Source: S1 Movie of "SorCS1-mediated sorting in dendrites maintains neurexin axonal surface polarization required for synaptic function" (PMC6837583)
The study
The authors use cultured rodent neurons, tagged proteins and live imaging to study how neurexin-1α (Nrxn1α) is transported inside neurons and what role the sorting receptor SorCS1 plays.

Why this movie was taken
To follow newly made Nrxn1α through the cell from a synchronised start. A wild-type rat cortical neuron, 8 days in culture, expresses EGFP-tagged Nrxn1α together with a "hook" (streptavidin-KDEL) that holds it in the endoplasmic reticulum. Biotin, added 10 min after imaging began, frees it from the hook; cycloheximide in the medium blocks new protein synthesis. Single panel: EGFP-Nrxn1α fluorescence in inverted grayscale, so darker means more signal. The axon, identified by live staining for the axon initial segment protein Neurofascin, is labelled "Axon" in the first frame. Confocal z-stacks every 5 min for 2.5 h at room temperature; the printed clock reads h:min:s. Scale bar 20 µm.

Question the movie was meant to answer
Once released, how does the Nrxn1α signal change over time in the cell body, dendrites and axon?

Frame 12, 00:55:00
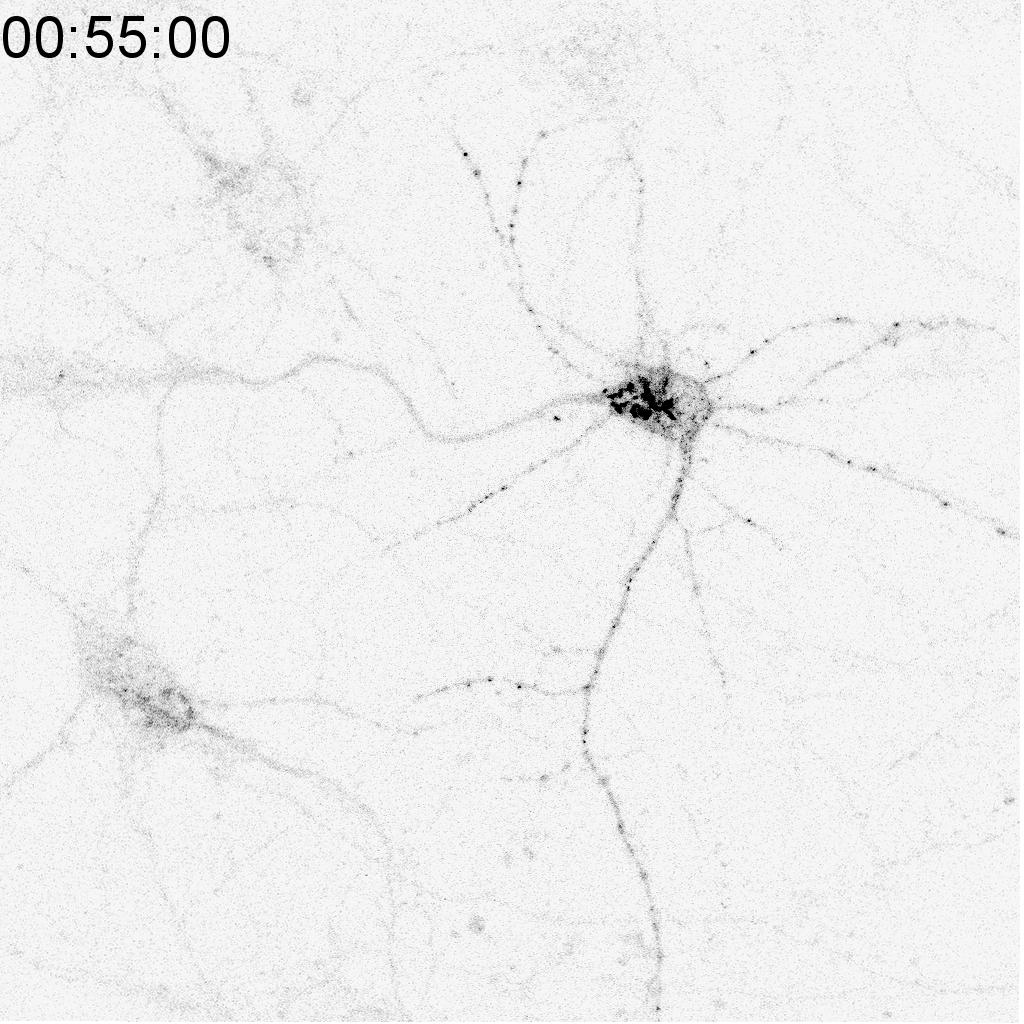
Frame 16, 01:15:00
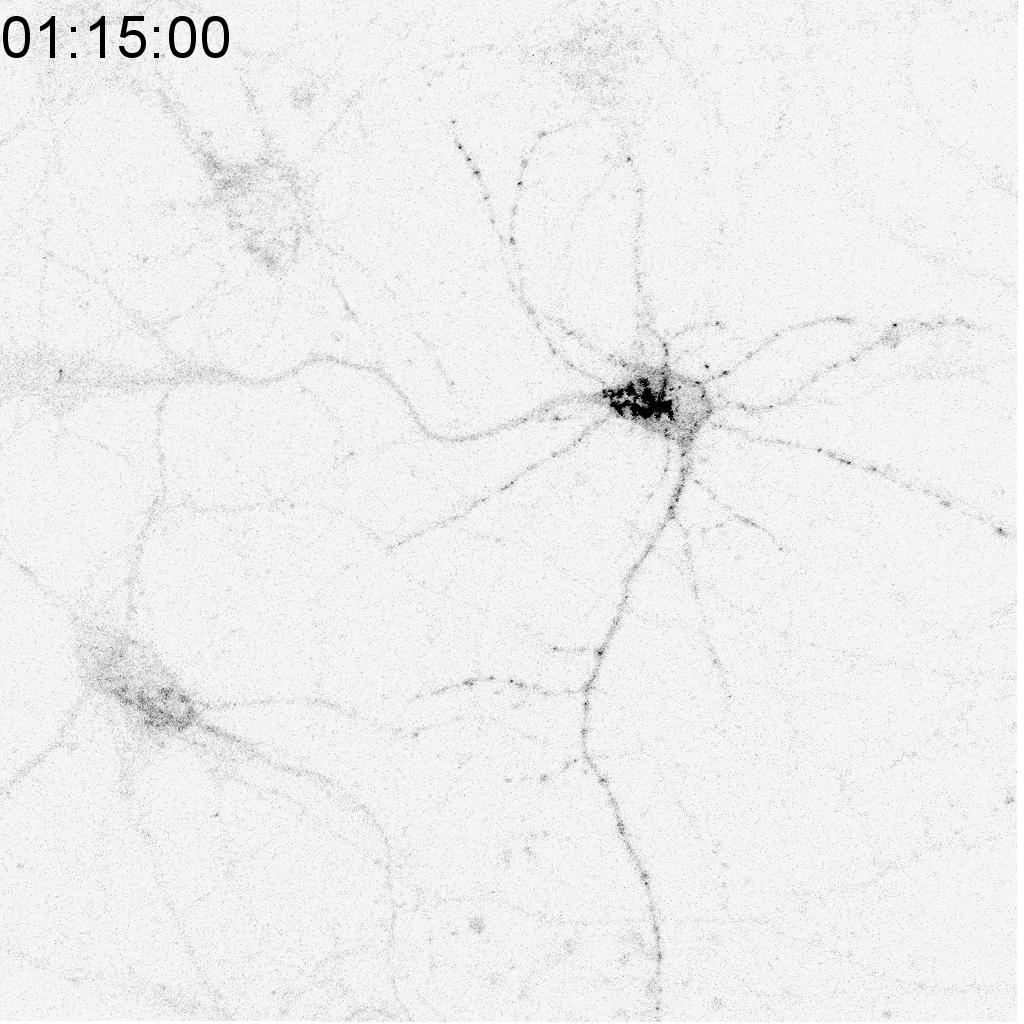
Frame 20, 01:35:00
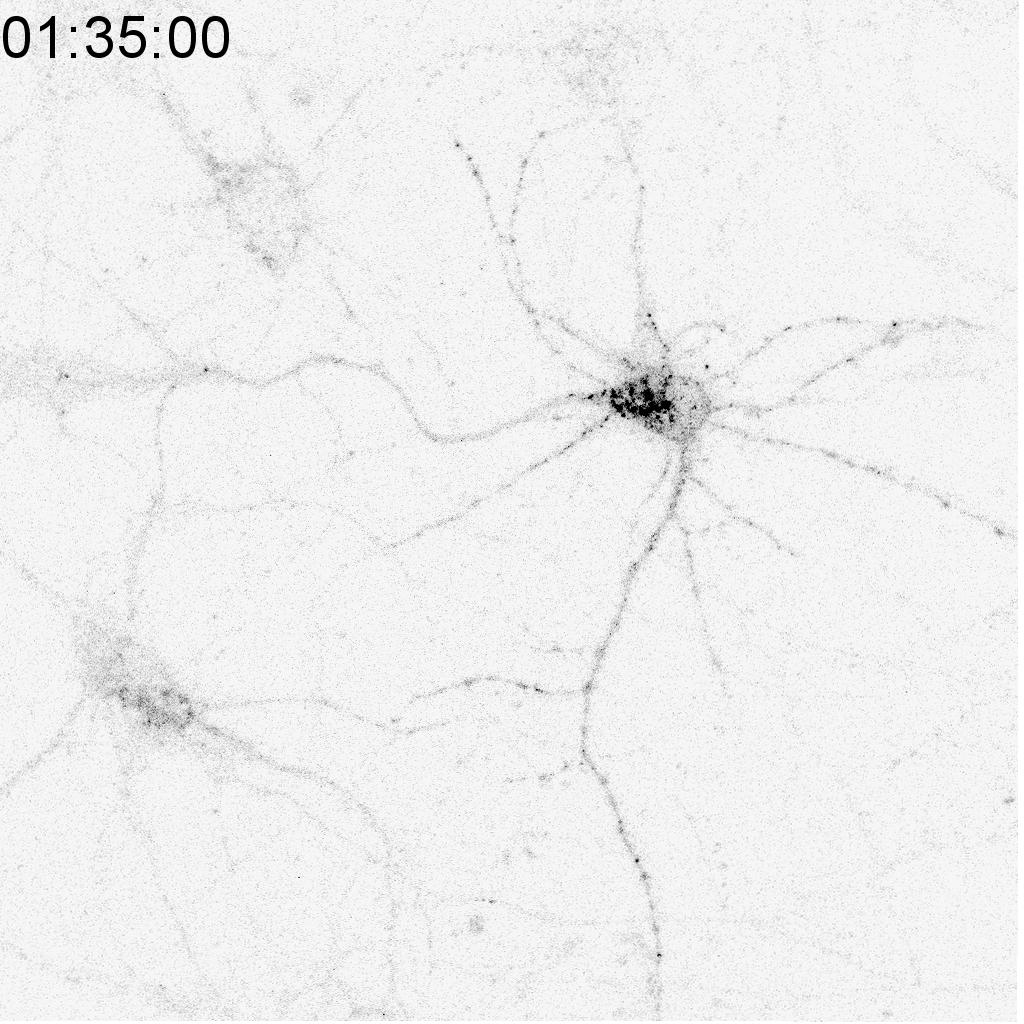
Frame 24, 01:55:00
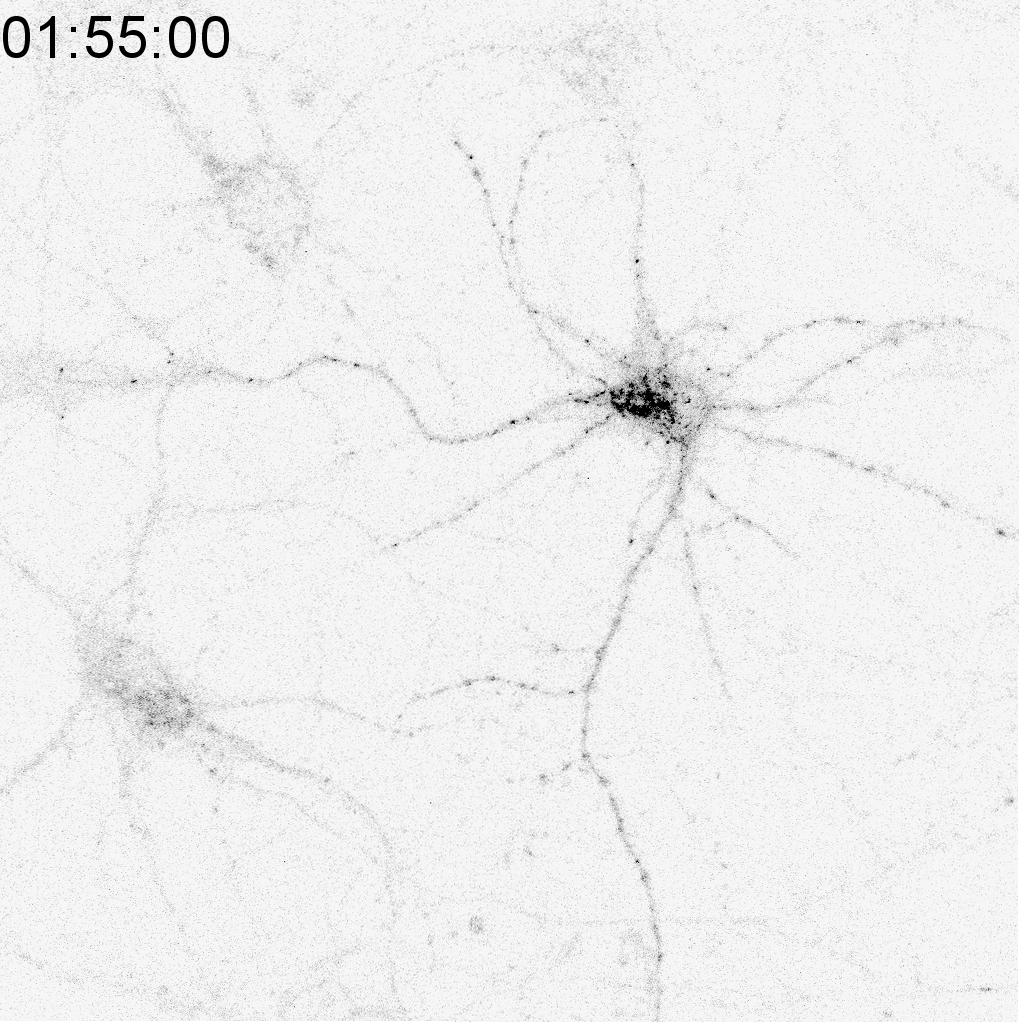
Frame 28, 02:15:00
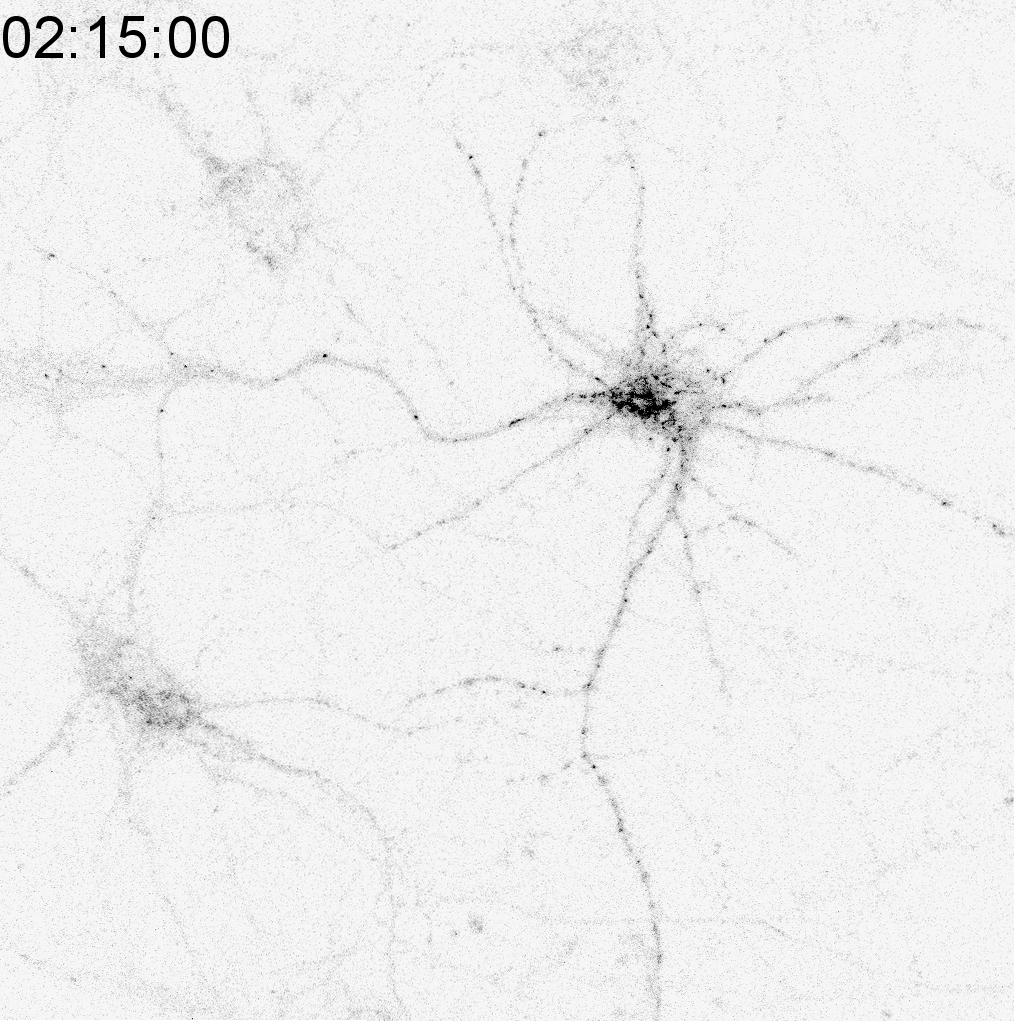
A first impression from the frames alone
Axonal Nrxn1α arrives abruptly, behind a slow front rather than as scattered early carriers. Seen: puncta gather at the axon base from 85 min while the shaft stays mostly smooth. A dense strand then fills the proximal axon at 100 min, and puncta reach about 40 µm at 105 min and about 70 µm at 110 min (distances from the earlier notes). Calculated: the outer limit advances only about 15-30 µm per 5 min, or 0.05-0.1 µm/s. Known: single axonal vesicles commonly run near 1 µm/s when warm, and slower at room temperature, so freely running carriers should cross the imaged axon within one or two frames. Inference: the axon entry zone may hold carriers and then let them through as a cohort with frequent pauses. A gradual rise in supply or time-dependent maturation of endosomal carriers could also give a steep onset. The speed mismatch is not explained by the background.

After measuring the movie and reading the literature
Neurexin fills one axon from its base
In one filmed neuron, labelled neurexin appeared in the axon late and filled it from the cell body outwards over about 15-20 minutes; a simple model using the start-and-creep motion of such carriers in a second neuron gives a similar spread, so the movie does not show a gate at the start of the axon, though it cannot exclude a brief burst of entry.

The authors held neurexin-1α in the ER, freed it with biotin at 10 min, and watched it spread. The first reader saw it enter the axon abruptly behind a slow front and suspected carriers are held at the axon base and then released.

What cannot be tested comes first: only one long neurexin movie of a neuron this age exists here (1 of 1), and none images the axon base quickly at onset. The gate is therefore untested directly.

Seen: the axon is almost empty in frames 8-15. At 100 min (frame 21) the base fills; signal in the first 10 µm rises from 30 to 55. The leading clear punctum is then at about 45, 80 and 109 µm in the next three frames. Dendrites and sharpness do not jump, and five of six off-axon paths stay near zero. Proximal-to-distal filling at about 0.1 µm/s is real in this axon. But the onset cannot be separated from a ramp of several frames, a bright punctum sits at 92-94 µm from frame 18, and two are on a side branch at 115 µm in frame 22, of uncertain ownership.

The speed mismatch compares a population front with single fast runs. In the one 1-Hz movie after onset (S3, one neuron), carriers are near-stationary 41-48% of the time and creep for 46-49%, with some fast runs. They are not more stationary at the base than elsewhere. A no-gate model using these speeds at my inferred pixel size puts the leading edge at about 4-8, 34-44, 59-66 and 75 µm in frames 21-24, close to what is seen. A slow front alone thus needs no gate.

Against me: the model expects about 1.3 proximal puncta in frame 21 and 6 were seen; it keeps accumulating where real counts level off; and the exact pattern appears in only 2-10% of runs with fast lines included. A burst of entry remains possible. S4 and S6 base counts also rise late, so they are not clean controls.

The paper reports the delay and the rise about 90 min after biotin; Fig 2E shows this neuron with puncta near the base, then further out. S3 Fig could not be opened. The nearest outside paper opened, PMC9894587, reports slower proximal transport of released synaptobrevin; myosin-V stalling at the initial segment is known (PMC5581344).

Verdict: a real filling pattern in one axon, largely ordinary; the gate is not supported and not excluded.

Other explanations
1. Burst of entry, including hold-and-release at the axon entry zone (the reader's idea): about 18%. For: base signal up in frames 17 and 19; frame-21 count 6 vs 1.3 expected; counts then level off. Against: S3 has no extra stationary time at the base, few puncta gather, step and ramp fit similarly. S3 was taken after onset, so a transient gate is untested; a burst could also come from supply in the soma.
2. Slower running only in the proximal axon: about 9%. For: reported for SYB2, 0.26 vs 0.52 um/s (PMC9894587). Against: S3 motile median 0.75-0.76 px/s at the base vs 0.64-0.90 further out.
3. Uninterrupted runs switched on just before frame 21, the front being an effect of 5-min sampling: about 6%. For: frame-22 branch puncta. Against: main shaft 55-90 um still empty in frame 22; hand-set simulations at 0.4 and 0.8 um/s match in 1% and 0.2%.
4. Focus, bleaching or display artefact: about 2%. Against: no dendrite or sharpness jump; off-axon paths.

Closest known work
PMC6837583 (source, opened): same neuron, delay and onset time; no front speed or gate found.
PMC9894587 (opened), the nearest outside paper: RUSH in rat hippocampal neurons with neurofascin-labelled axons; SV proteins imaged entering axons about 20-30 min after biotin; SYB2 slower in proximal than distal axon, SYT1 not significantly. Differs: other cargo, no long delay, no front followed.
PMC5581344 (opened): recruited myosin-V stalls kinesin cargo at the initial segment; artificial arrest, no timed release.
PMC5702059 (opened): EFA6/ARF6 at the initial segment limits Rab11/integrin entry into mature cortical axons; exclusion, not delayed release.
PMC4814528 (search abstract only): pre-axonal exclusion zone.
Left as new: only the front measurement for neurexin in one axon.

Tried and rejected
Focus/display jump (rejected). Off-axon null (near zero on five of six paths). Step vs ramp (not separable). Base-specific pausing in S3 (not found). Hand-set simulations, replaced by resampled S3 speeds. S4/S6 first traces left the axon; retraced, both show a late rise in base counts, so I no longer use them as negatives. S2: two fast events at 37-45 um not assignable. S3 printed bar doubted, so both scales are given. Dendrite kymograph shows puncta throughout, so the quiet axon is not a detector failure.

